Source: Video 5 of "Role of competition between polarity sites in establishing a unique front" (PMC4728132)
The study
The authors image polarity proteins in living Saccharomyces cerevisiae and change how these proteins move between membrane and cytoplasm, to ask how a cell ends up with one front. One tool is Bem1-CAAX: the polarity scaffold Bem1 carrying the membrane-anchoring tail (polybasic-prenyl motif) of Cdc42.

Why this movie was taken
It is an 'anchor away' test of the tool. Rapamycin makes FKBP and FRB bind tightly. In this strain (DLY20489; rsr1, fpr1, tor1-1) ribosomes carry FKBP (on Rpl13a) and Bem1-GFP-CAAX carries FRB. Cells in mid-log growth were put on agarose slabs with DMSO (left panel, control) or 50 µg/ml rapamycin (right panel) and filmed at 24°C. The only signal is Bem1-GFP-CAAX, shown inverted (darker means more GFP), as deconvolved maximum-intensity projections. The printed clock (min:s) runs from 00:00 to 18:45, about 45 s per frame over 26 frames; the delay between mounting and 00:00 is not stated. Scale bar 5 µm.

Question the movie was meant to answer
Where is Bem1-GFP-CAAX in the cells over time, and does this differ between DMSO and rapamycin?

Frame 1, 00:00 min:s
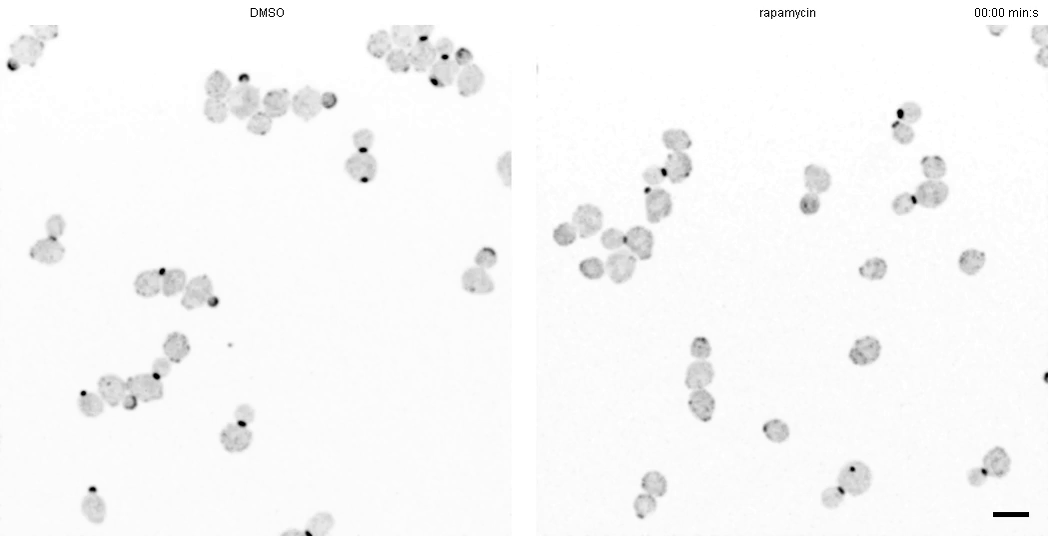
Budding yeast grow from one front, where Cdc42-GTP clusters on the plasma membrane and directs growth into a bud. Bem1 is known to sustain that cluster by linking Cdc42-GTP to its activator Cdc24 and to a PAK, a positive feedback loop. Without Rsr1, cells cannot read their bud-site landmarks, but they still polarize. The CAAX tail should hold Bem1 on membrane. Rapamycin can couple it to abundant ribosomes, while fpr1 removes the main competing rapamycin-binding protein and tor1-1 spares the cells from growth arrest. The test is whether cytoplasmic ribosomes can capture and pull away Bem1-GFP-CAAX, which would mean that it leaves the membrane or that its attachment can be overcome.

At the start, both populations are polarized and at mixed cell-cycle stages. In DMSO, Bem1-GFP-CAAX concentrates in small buds, as caps on larger buds, and at mother-bud necks, where Bem1 normally gathers around cytokinesis. Rapamycin cells show the same intense neck and compact cortical foci, and others have only weak, patchy rims. Ribosomes have therefore not emptied the polarity sites, either because the drug has barely acted or because the tail resists. Unpolarized cells here could simply be between polarity phases, so they are not yet evidence of a drug effect.

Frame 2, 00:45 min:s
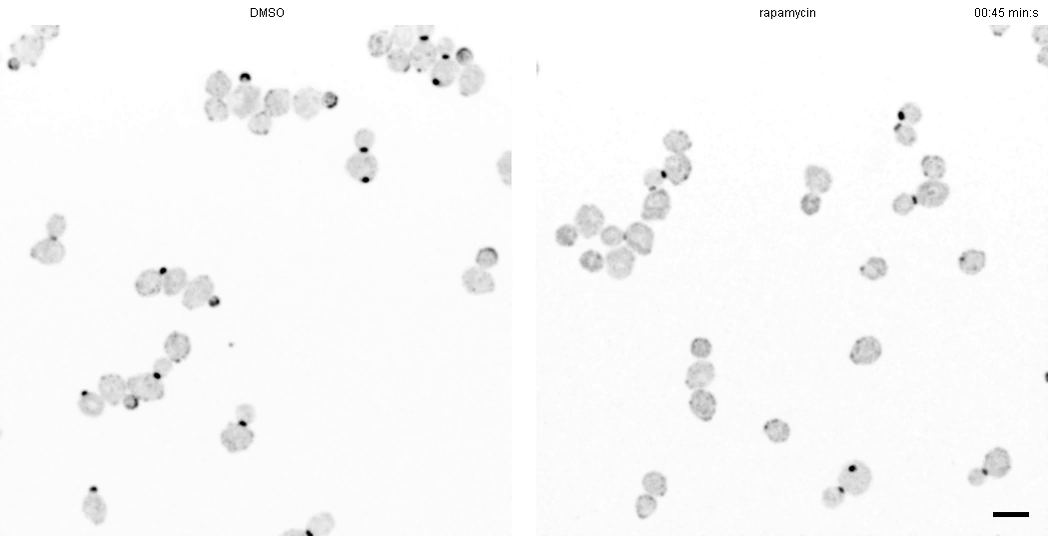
Ribosomes have probably begun to capture Bem1-GFP-CAAX in the rapamycin cells, and the weaker polarity sites yield first. Within 45 s, a compact focus beside one mother fades from intense to faint, a nearby neck dims, and caps on several small cells or buds flatten into a more even signal. In a few cells, including the mother whose focus faded, a band of signal surrounds a pale interior. That would fit Bem1 joining ribosomes in the cytoplasm or on the ER, excluded from vacuole or nucleus, but a projection cannot separate these from the cell surface.

The response is uneven: other necks stay intense, small cortical spots persist on some single cells, and the focus on one large cell strengthens, so Bem1 can still accumulate at some sites. DMSO cells keep their necks, bud caps and foci. Polarity clusters can also fluctuate or end with cytokinesis, but losses in several rapamycin cells at once make a drug effect more likely than at 00:00.

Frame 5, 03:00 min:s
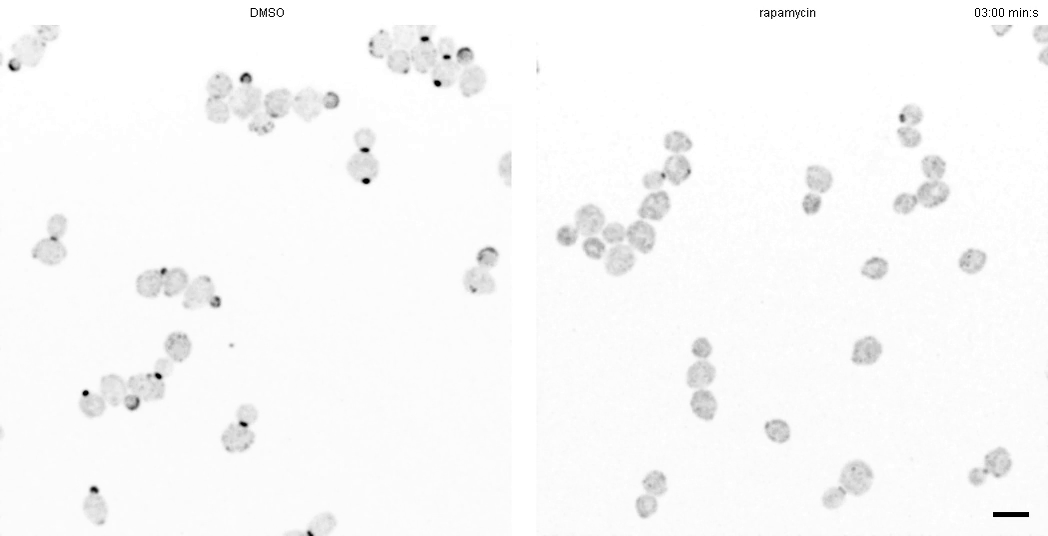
Ribosomes now appear to be stripping Bem1-GFP-CAAX from even the strong polarity sites in rapamycin. The focus on the large cell is still intense at 01:30, shrinks to a speck by 02:15 and is barely detectable by 03:00, so its earlier strengthening was only a delay. Several bright necks fade over the same period. The most intense site, a broad focus on one small cell, is weakening but still clearly labelled at 03:00, and one neck keeps a smaller remnant, so the richest sites take longest to empty. What remains elsewhere is weak, mottled signal across the cells, some with pale interiors, as expected for protein held on ribosomes and excluded from vacuole or nucleus.

DMSO cells keep intense necks and bud foci, which argues against bleaching or synchronous cytokinesis. One budded DMSO mother even strengthens a small cortical focus.

The CAAX tail therefore does not hold Bem1 irreversibly. Ribosomes may trap molecules that detach, or pull on those still attached. Losing Bem1 could also weaken the feedback that recruits more, hastening collapse, but Cdc42 itself is not visible here.

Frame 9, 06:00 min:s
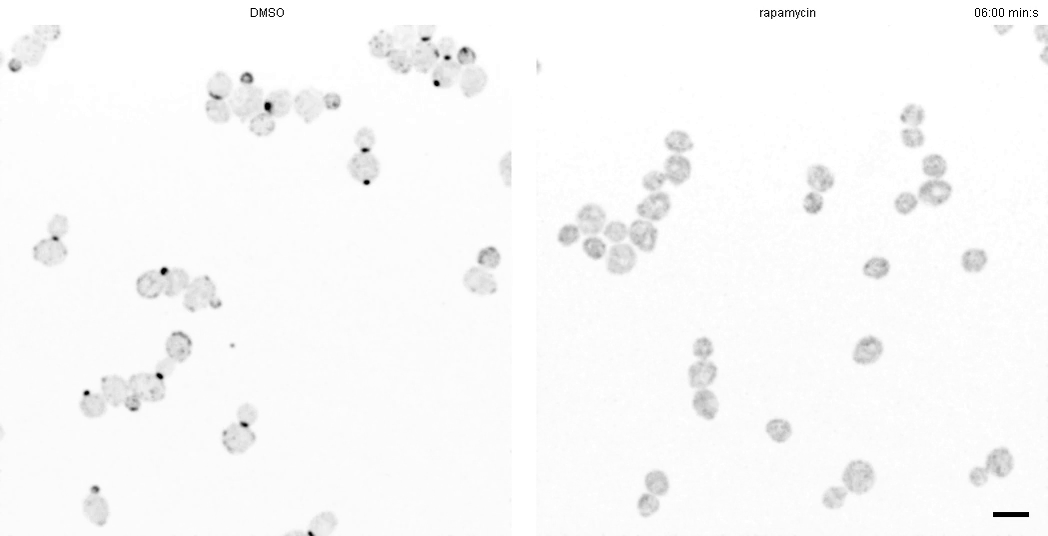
In rapamycin, ribosomes finish clearing the visible clusters. A neck speck lasts until about 04:30, and the focus on one small cell, the richest at the start, shrinks steadily and is only a trace at 06:00. One mother shows a small spot at 04:30, but no cell builds a lasting new cluster. Bem1-GFP-CAAX stays as weak, mottled signal around pale interiors. Since 00:00 this diffuse signal has fallen by only about 13%, against about 29% in DMSO cell bodies, so protein leaving the clusters has probably moved into the ribosome-bearing cytoplasm rather than been destroyed.

DMSO cells show what the intact system can do. One apparently unbudded cell has only a faint patch at 03:00; at 03:45 a stronger patch appears elsewhere on its cortex. The two coexist, then only one intense, compact focus remains by 06:00. That fits positive feedback with merging or competition between clusters. Two touching cells nearby gain a patch at their contact at 04:30, lose it at 05:15 and regain it by 06:00. Caps on several buds break up or fade, either as temporary dips or as growth shifts to the whole bud surface.

Losing a cap is therefore not by itself a drug effect. The stronger evidence is loss across all rapamycin cells without replacement, while DMSO necks and several foci persist.

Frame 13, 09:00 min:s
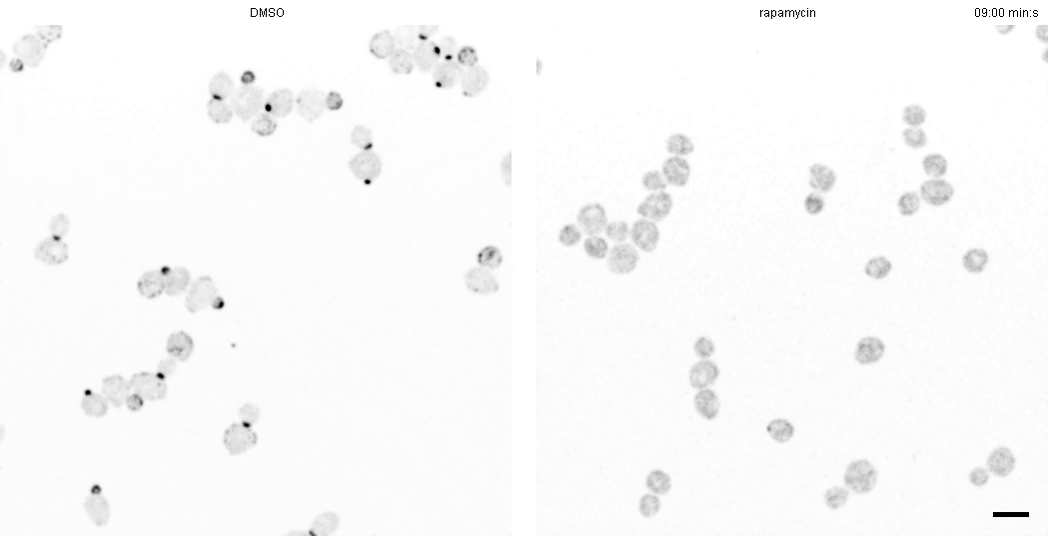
The DMSO cells keep rebuilding and reshaping their fronts, while the rapamycin cells still cannot make one. The clearest case is a small DMSO bud whose signal is weak until 06:45, then gains a cap by 07:30 that is intense from 08:15 onward. A front can thus rebuild within about 90 s in a bud that already exists, probably because residual Cdc42-GTP recruits Bem1, which brings in more activator. A weak cap may therefore be only a temporary dip. A larger bud shows the reverse, with a cap that brightens at 06:45 and largely disperses by 07:30.

In the crowded DMSO group another focus, faint at 06:00, becomes intense by 08:15 and persists, and the wavering patch between two touching cells in a neighbouring group strengthens from 08:15. Most existing necks and foci remain. In one mother-bud pair the neck signal tilts at 06:45 and then lies off the axis between the cells, the first sign that this daughter is coming loose after division.

The last trace of the richest rapamycin focus is gone by 06:45, and these cells keep weak, mottled Bem1-GFP-CAAX, with at most a faint speck on one cell. Capture by ribosomes thus appears sustained, holding Bem1 too dispersed to restart a visible cluster.

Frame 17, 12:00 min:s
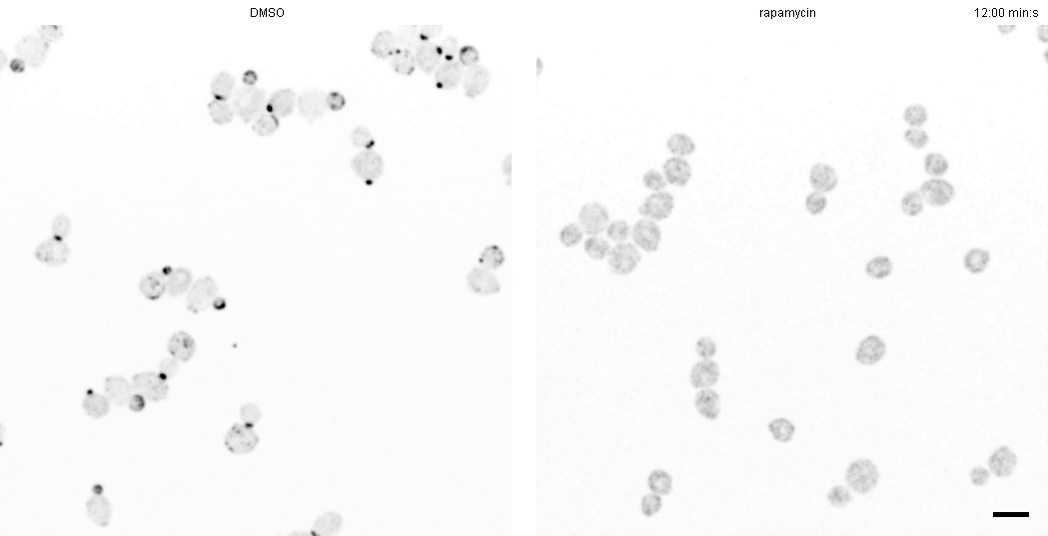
In DMSO, the fronts inside buds behave as dynamic clusters that repeatedly disperse and re-form, while most neck signals and compact foci on mothers are steadier. One small bud holds an intense cap until 09:45, splits it into several weaker cortical patches by 10:30, and regains a strong cap by 12:00. A larger bud goes from patches to a cap at 10:30 and back to patches by 11:15. Positive feedback alone would favour a stable cluster, so something probably opposes it. Phosphorylation of Cdc24 by the PAK Cla4, which blunts its stimulation by Bem1, is known from other work (PMC5386590), and dilution by delivered membrane is another candidate; neither is visible here.

An apparently unbudded DMSO cell raises a compact patch at 11:15 that has faded by 12:00, so a cluster can start without taking hold. The patch between two touching cells, by contrast, becomes intense at 10:30 and stays.

In rapamycin, Bem1-GFP-CAAX stays weak and mottled, and no cluster forms through 12:00. Since DMSO buds can rebuild a cap within about 90 s, this prolonged absence is not an ordinary dip and supports sustained ribosomal capture.

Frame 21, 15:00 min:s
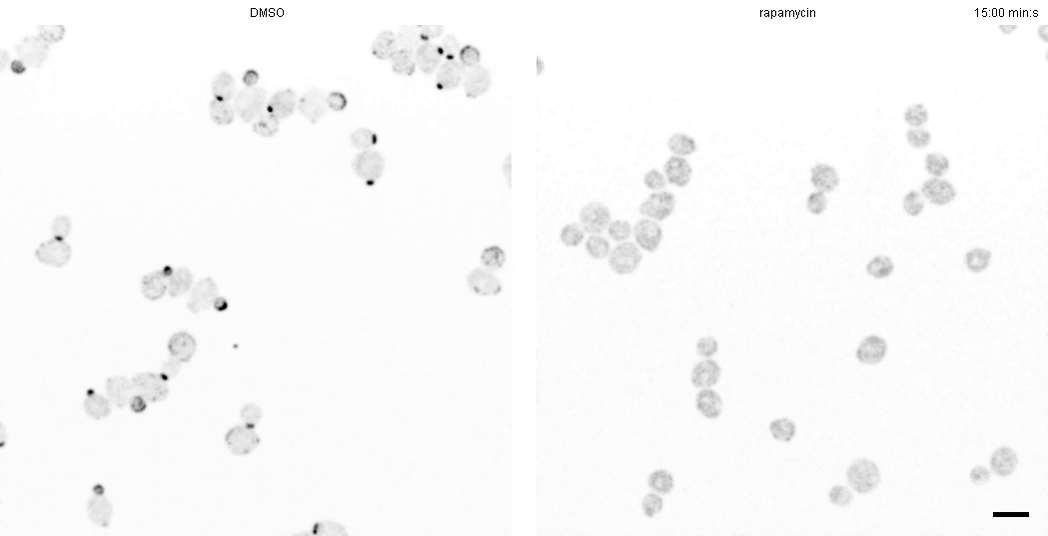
In DMSO, a daughter cell appears to swing round after division and carry its Bem1-GFP-CAAX patch with it. The patch began as the signal between the two cells, tilted when the daughter loosened, and then jumps about 36° around the daughter within 45 s, lying on its free side by 12:45. It keeps its bar shape, about 1.3 µm long, and the daughter's long axis turns in the same direction. Rotation of the whole cell is therefore more likely than a front sliding along a fixed cortex, although a projection cannot exclude some drift. The partner's focus stays at the opposite end. The patch may be what remains of cytokinesis, or a new daughter front beside the old division site.

One neck weakens by 15:00, perhaps as cytokinesis ends. Its mother gathers a patch beside that neck at 13:30, which spreads and fades by 15:00, so a new front there does not take hold. One small bud again gains a cap around 13:30, then spreads it into a thinner rim, while another keeps its cap, so dispersal is not synchronous.

Rapamycin cells remain weak and mottled, with no new front, as continued ribosomal capture predicts.

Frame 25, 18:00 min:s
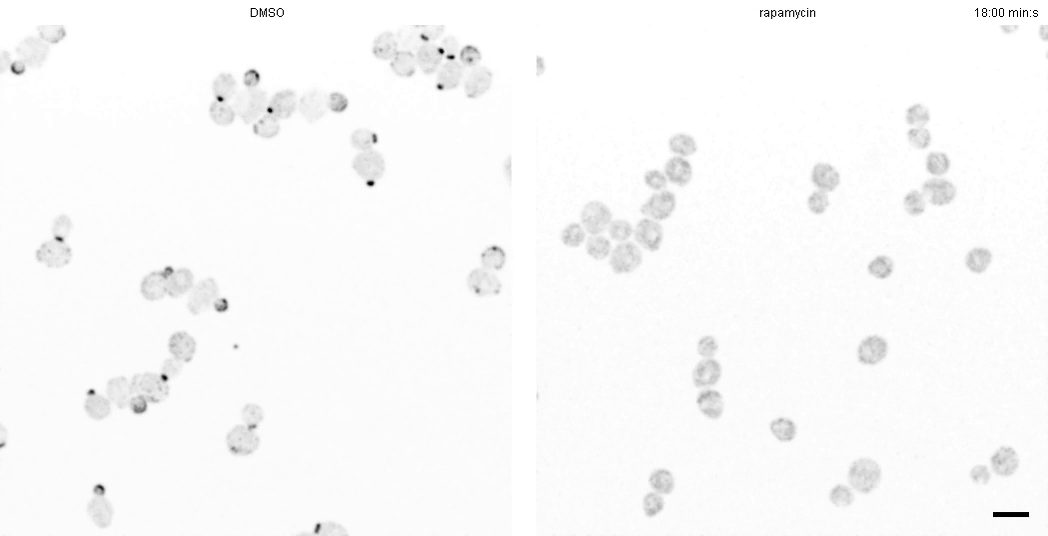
In DMSO, one mother-bud pair appears to be retiring its division site while its polarity machinery tries a new place. Its neck signal, already weakening at 15:00, fades further by 18:00, and a Bem1-GFP-CAAX patch appears on the mother's cortex far from the neck at 16:30, then weakens. After the short-lived patch beside the neck at 13:30, this is a second attempt at a different place. This supports the end of cytokinesis, probably freeing Bem1 for the next front, with feedback starting clusters that do not yet hold. Other necks stay intense, as expected of cells dividing out of step.

A compact focus beside two touching cells opens into a small, patchy rim, consistent with a young bud enlarging beneath it and Bem1 spreading over the growing membrane. A neighbouring bud's intense cap weakens at 15:45, breaks up by 16:30 and does not fully recover. The patch on the daughter that swung round stays put but loses about half its signal, while its partner's focus stays intense.

Rapamycin cells still show only dispersed signal. None attempts even a transient patch like the DMSO mother's, so ribosomal capture appears sustained.

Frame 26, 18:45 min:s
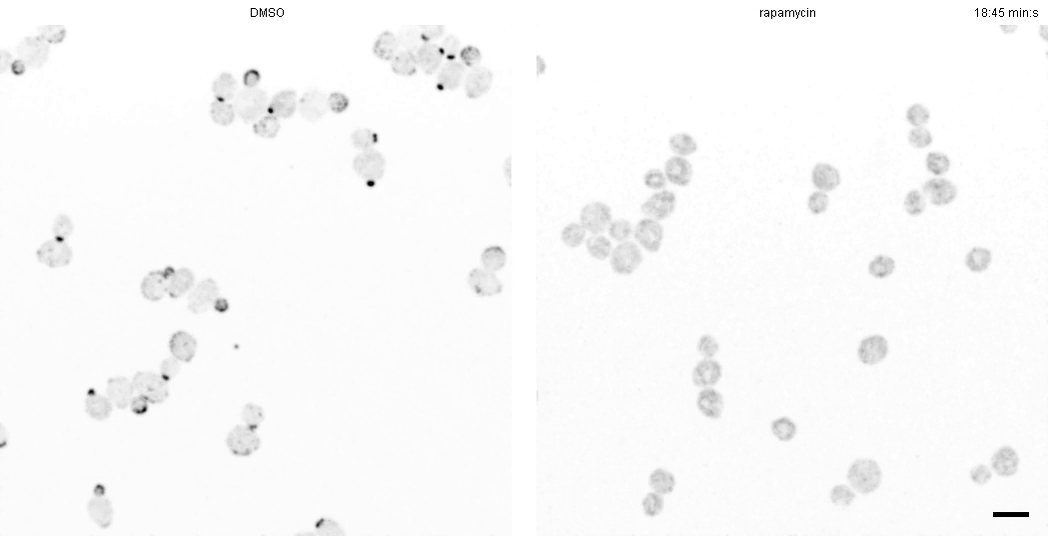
Fronts in DMSO are still reorganizing as the movie ends, while ribosomes keep the rapamycin cells without one. In one chain of DMSO cells, a small bud whose Bem1-GFP-CAAX was diffuse at 18:00 regathers it into an intense cap at its far tip within 45 s, as expected if feedback can rebuild a front from residual Cdc42-GTP. At the end of the same chain, a compact focus persists on another cell. The mother that was trying a new site now has several weak patches along the same cortex, opposite a still-labelled neck, so its cluster has not consolidated and its division site is not fully retired.

Rapamycin cells retain only mottled signal around pale interiors. Bem1's CAAX tail therefore does not prevent its removal: ribosomes cleared most visible clusters within about 3 min of recorded time and the last trace within about 6 to 7 min, and then kept them from re-forming. This fits exchange between membrane and cytoplasm, but does not exclude ribosomes actively pulling Bem1 off.

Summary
Budding yeast keep a polarity front through feedback: Cdc42-GTP recruits Bem1, which brings the activator that makes more Cdc42-GTP. Here Bem1 carries a membrane tail, and rapamycin can couple it to ribosomes. At 00:00 both populations have Bem1-GFP-CAAX at necks and compact cortical foci, and DMSO cells also show prominent bud caps. In rapamycin, weaker sites dim by 00:45, the strong focus on one large cell is barely detectable by 03:00, and the richest focus, on one small cell, leaves a last trace at 06:00. Afterwards only weak, mottled signal remains, often around pale interiors, and no strong front forms through 18:45.

DMSO cells keep working fronts. One resolves two patches into a single new focus between 03:45 and 06:00, two more foci arise later, and bud caps disperse and re-form, once within about 90 s. One daughter appears to swing round after division, carrying its patch to its free side by 12:45, and another bud regains its cap at 18:45. Ribosomal capture probably keeps Bem1 too dispersed for feedback to rebuild a cluster.

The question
Yes, localization differs. In DMSO, Bem1-GFP-CAAX stays concentrated at necks, caps and foci, though individual sites change. In rapamycin it starts at similar sites, then becomes dispersed and stays so. Compare 00:00 with 03:00, when most clusters are lost, and 06:45 to 18:45, when none are rebuilt. The movie answers clearly for loss of polarized clusters. It answers only partly for where Bem1 goes: mottling around pale interiors, and diffuse signal that falls less than in DMSO by 06:00 (about 13% against 29%), fit cytoplasmic ribosomes, but projections without membrane or ribosome markers cannot prove it. Nor can it distinguish capture of detached Bem1 from active pulling. Unknown time since mounting leaves the true onset and rate uncertain.

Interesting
1. Rapamycin clusters collapse unevenly: one large cell's focus strengthens at 00:45 before nearly vanishing by 03:00, while the richest focus fades gradually to 06:00. Feedback may sustain rich clusters until Bem1 falls below a threshold, or rich sites may simply take longer to empty. Confidence is low, since drug entry may differ and the darkest sites saturate the display. Test with single-cell traces, graded rapamycin and a Cdc42-GTP reporter.

2. DMSO bud caps repeatedly disperse and re-form, while most necks and mother foci are steadier. Negative feedback or membrane delivery may oppose clustering in buds. The dynamics are clear (moderate confidence because of projection); the cause is a guess. Test with faster 3D imaging, non-phosphorylatable Cdc24 and blocked exocytosis, comparing native Bem1.

3. The neck patch of one DMSO pair tilts at 06:45 and jumps about 36° around the daughter at 12:45, bar shape intact, as the daughter's long axis turns too, while the partner keeps an opposite focus. A daughter swinging at cell separation explains this better than a sliding front (moderate confidence). The patch may be a cytokinesis remnant or a new front near the old site. Test with a bud-scar or septin marker that would show the cell turning.

